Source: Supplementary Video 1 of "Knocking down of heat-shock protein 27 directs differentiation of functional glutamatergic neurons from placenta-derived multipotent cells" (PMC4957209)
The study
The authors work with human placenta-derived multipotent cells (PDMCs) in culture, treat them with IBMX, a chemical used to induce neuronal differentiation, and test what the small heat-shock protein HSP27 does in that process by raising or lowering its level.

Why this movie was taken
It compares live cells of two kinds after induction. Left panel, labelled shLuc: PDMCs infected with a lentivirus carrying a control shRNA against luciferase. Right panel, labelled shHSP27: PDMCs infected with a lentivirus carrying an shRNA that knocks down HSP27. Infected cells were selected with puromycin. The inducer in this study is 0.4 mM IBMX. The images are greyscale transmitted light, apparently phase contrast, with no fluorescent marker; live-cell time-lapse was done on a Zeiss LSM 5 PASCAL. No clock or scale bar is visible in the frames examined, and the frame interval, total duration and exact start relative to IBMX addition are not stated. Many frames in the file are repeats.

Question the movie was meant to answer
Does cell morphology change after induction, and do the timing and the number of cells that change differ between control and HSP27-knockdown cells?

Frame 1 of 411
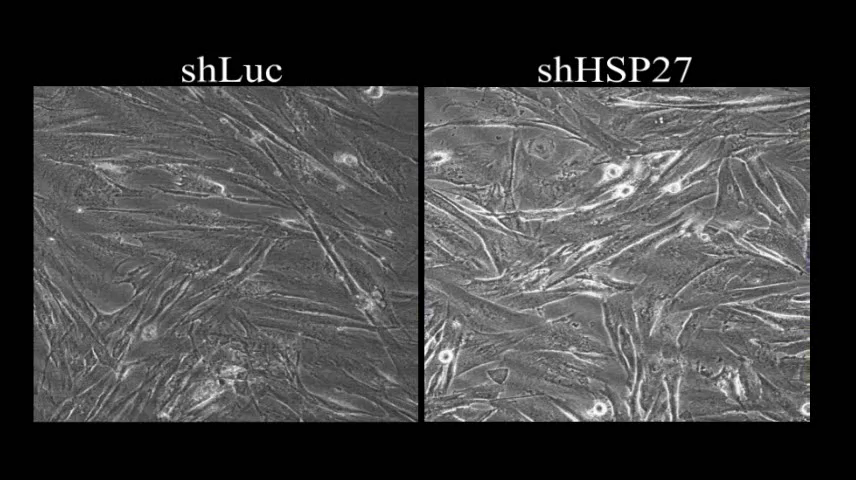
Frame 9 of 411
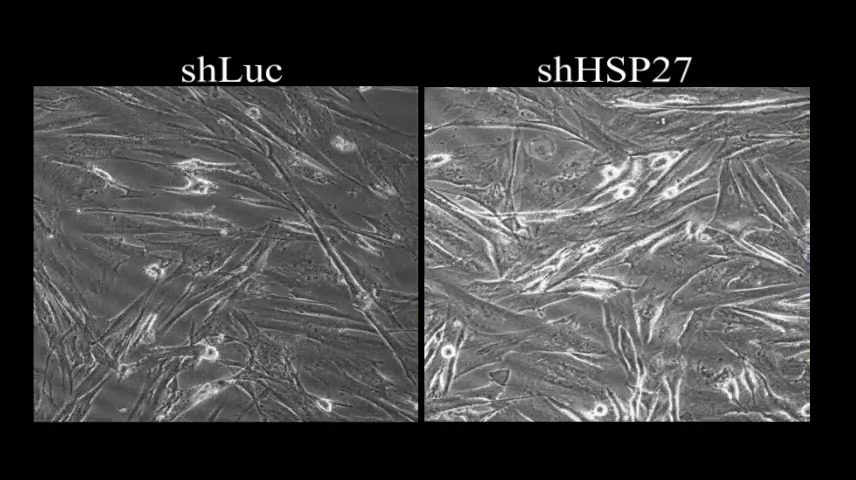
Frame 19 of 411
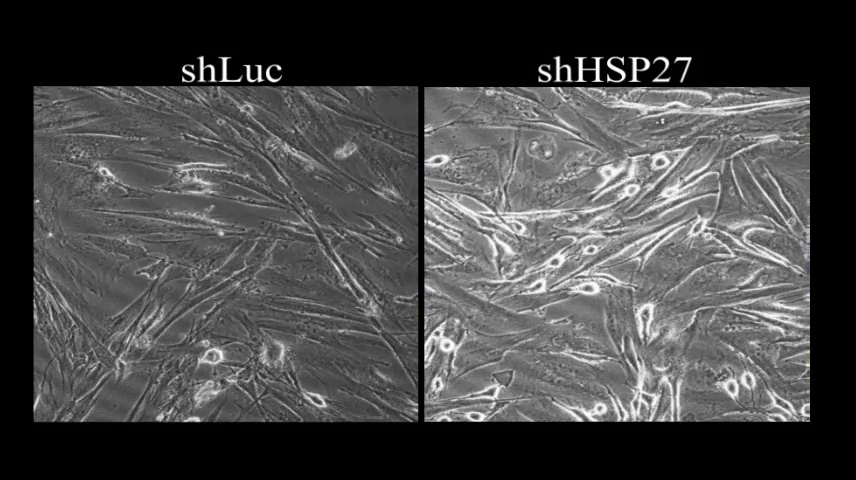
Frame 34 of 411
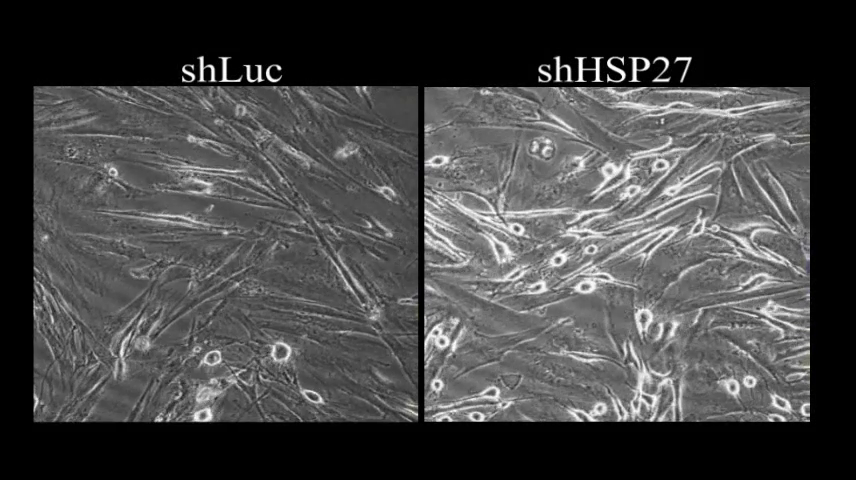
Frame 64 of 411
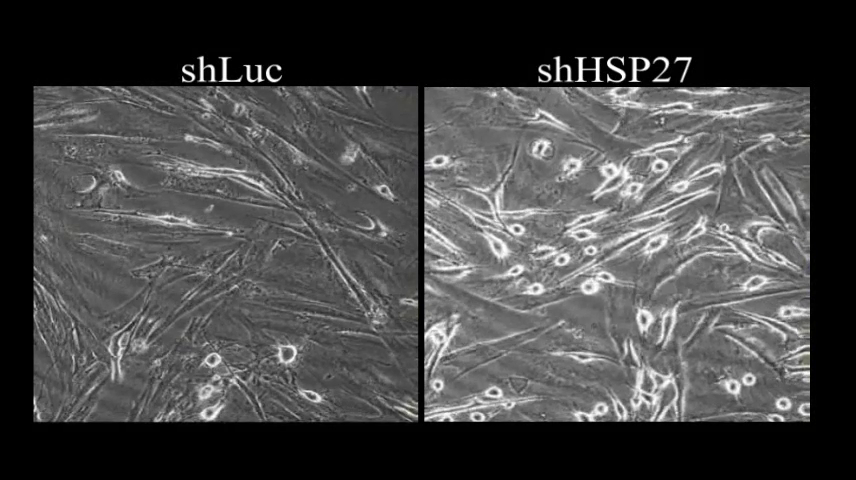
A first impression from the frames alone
HSP27 loss may impair recovery from retraction rather than trigger retraction. Seen: both cultures retract at the first step. Some control cells that were thick at frames 9 to 12, including the forked upper cell, are flat or faint by frames 19 to 34, while the depleted culture accumulates compact bodies. Inference: the cultures may differ mainly in the rate of return to the spread state, with retracted cells becoming trapped when HSP27 is low. Known from other systems: HSP27 supports actin assembly and stress-fibre repair, which re-spreading needs. The notes describe the separate facts but treat the difference as more conversion. Unequal starting layers and few control cells limit this.

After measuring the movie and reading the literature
Control cells briefly retract; knockdown cells keep rounding
In one field each, at least 2 of about 9 early-retracting control cells flattened again and none of about 14 cells short of HSP27 did, but fully rounded cells rarely re-spread in either culture, so the movie cannot show whether HSP27 loss blocks recovery or simply makes more cells round up.

The test that would decide this, rates of retraction and return per cell, could not be run: cells in the overlapping layers cannot be counted, there is one field of each kind, and the time of IBMX addition is unknown.

Human placental cells given IBMX draw in their flat bodies and become compact and bright, with fine processes. The first reader saw control cells retract at the start and flatten again, and proposed that HSP27 loss impairs recovery rather than triggering retraction.

The early event is real. About nine control cells thicken between the first two distinct images. At least two flatten again: the forked cell, by frame 49, not 34, and a granular cell by 19-24. A third relaxes, and two relax but later round up. None of about fourteen knockdown objects relaxes (5/9 vs 0/14, p = 0.004; strict re-flattening 2/9 vs 0/14, p = 0.14; unblinded). Newly bright area from the first step is 44% preserved after 15 images in control and 82% in knockdown. Lower persistence in control recurs in 6 of 6 early windows at one threshold but 4 of 6 at a stricter one. This supports a difference among partly retracted cells.

The wider inference is not shown. Fully compact cells are retained in both cultures: tracked bodies end at 0.24 and 0.20 per 100 body-images, and by hand about 2 of 14 control and 4 of 28 knockdown bodies are lost. One knockdown loss looks like lysis. A looser, noisier detector gave faster loss in control. Far more knockdown bodies accumulate, 70 against 22 standing at the end, which could come from more retraction, from less return at the partial stage, or from more cells at the start. Losses are too few to exclude a several-fold difference.

Plain rivals remain. The control burst comes in one step after a lower-contrast image, while knockdown already has about nine compact bodies, so panels may be at different times. The knockdown layer is brighter and patchier, raising chance overlap.

The paper reports earlier onset and more neuron-like cells; Figure 4B agrees at 6 h and shows some rounded knockdown cells before treatment. Reversal is not discussed in the text searched. Reversible, stress-driven retraction giving neuron-like shape is already reported in chemically induced rat mesenchymal cells; IBMX rounding is known; HSP27 is linked to cAMP-driven actin change.

What is left is narrow and untested: HSP27 may keep partly retracted cells reversible. Several fields, counted nuclei, matched IBMX times and washout would test it.

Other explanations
1. First reader's reading, recovery impaired so that retracted cells are trapped. For: the partial-stage results above (5/9 vs 0/14; 6 of 6 and 4 of 6 windows). Against: fully compact control cells are trapped too (about 12 of 14 kept); nothing shows that retraction itself is not raised. About 20% in the narrowed form (partial stage only), under 10% as written ('rather than trigger').
2. Handling or timing transient: a medium change or time gap before the second control image, or panels at different times after IBMX. For: the control burst comes in one step after a lower-contrast first image, and knockdown already has about 9 compact bodies at frame 1. Against: lower persistence in control also appears in later windows, such as frames 34-44 and 46-54. About 30% as a main source of the first-wave difference; compatible with the best explanation.
3. Unequal starting layers and brightness: knockdown is brighter and patchier, with rounded cells before treatment, and higher chance overlap. Not excluded; about 20% as a major contributor.
4. Death or detachment in knockdown. For: one abrupt collapse. Against: the paper reports no TUNEL rise, in cells harvested after puromycin selection and not stated to be IBMX-treated. About 5%.
These overlap and need not sum to 100%.

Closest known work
Nearest: PMC2667250 (opened at passages): chemically induced rat marrow mesenchymal cells look neuron-like through retraction of cytoplasmic processes, described as reversible and stress-driven. Same: retraction giving a neuron-like shape, reversible. Differs: other inducer and cells, no HSP27 knockdown. Left as new: only a possible HSP27 dependence of early relaxation, unproven here.
PMC4957209 (source, opened): same movie; earlier and greater conversion, not early reversals.
PMC7402296 (opened at passages): IBMX-treated mesenchymal cells become refractile and rounded with processes, greatest change 0-12 h; no knockdown.
PMC3117753 (opened at passages): cAMP/PKA leads to HSP27 phosphorylation through MK5, linked to F-actin rearrangement; no re-spreading test.
PMC8930865 (opened at passages): same group; HSP27 silencing alone without inducer has little effect on PDMC shape.
PMC1087488 (opened; only reference-list passages returned): Hsp27 and neurite growth; not used as evidence.

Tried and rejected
Loose ring detector and Kaplan-Meier survival: faster loss in control, against my reading, but many tracks were cell edges and flicker; hysteresis tracks with inspection of every ended track removed the difference. The idea that the persistence difference is confined to the first wave: rejected, since most early windows show it at the lower threshold. Stage motion: no jumps. Focus or contrast at frame 1 as the whole cause: rejected, single cells visibly retract and relax. Knockdown re-spreading at x665, y340: rejected as recovery, abrupt and granular. Video 2 as control: unsuitable. Per-cell rates: could not be run.

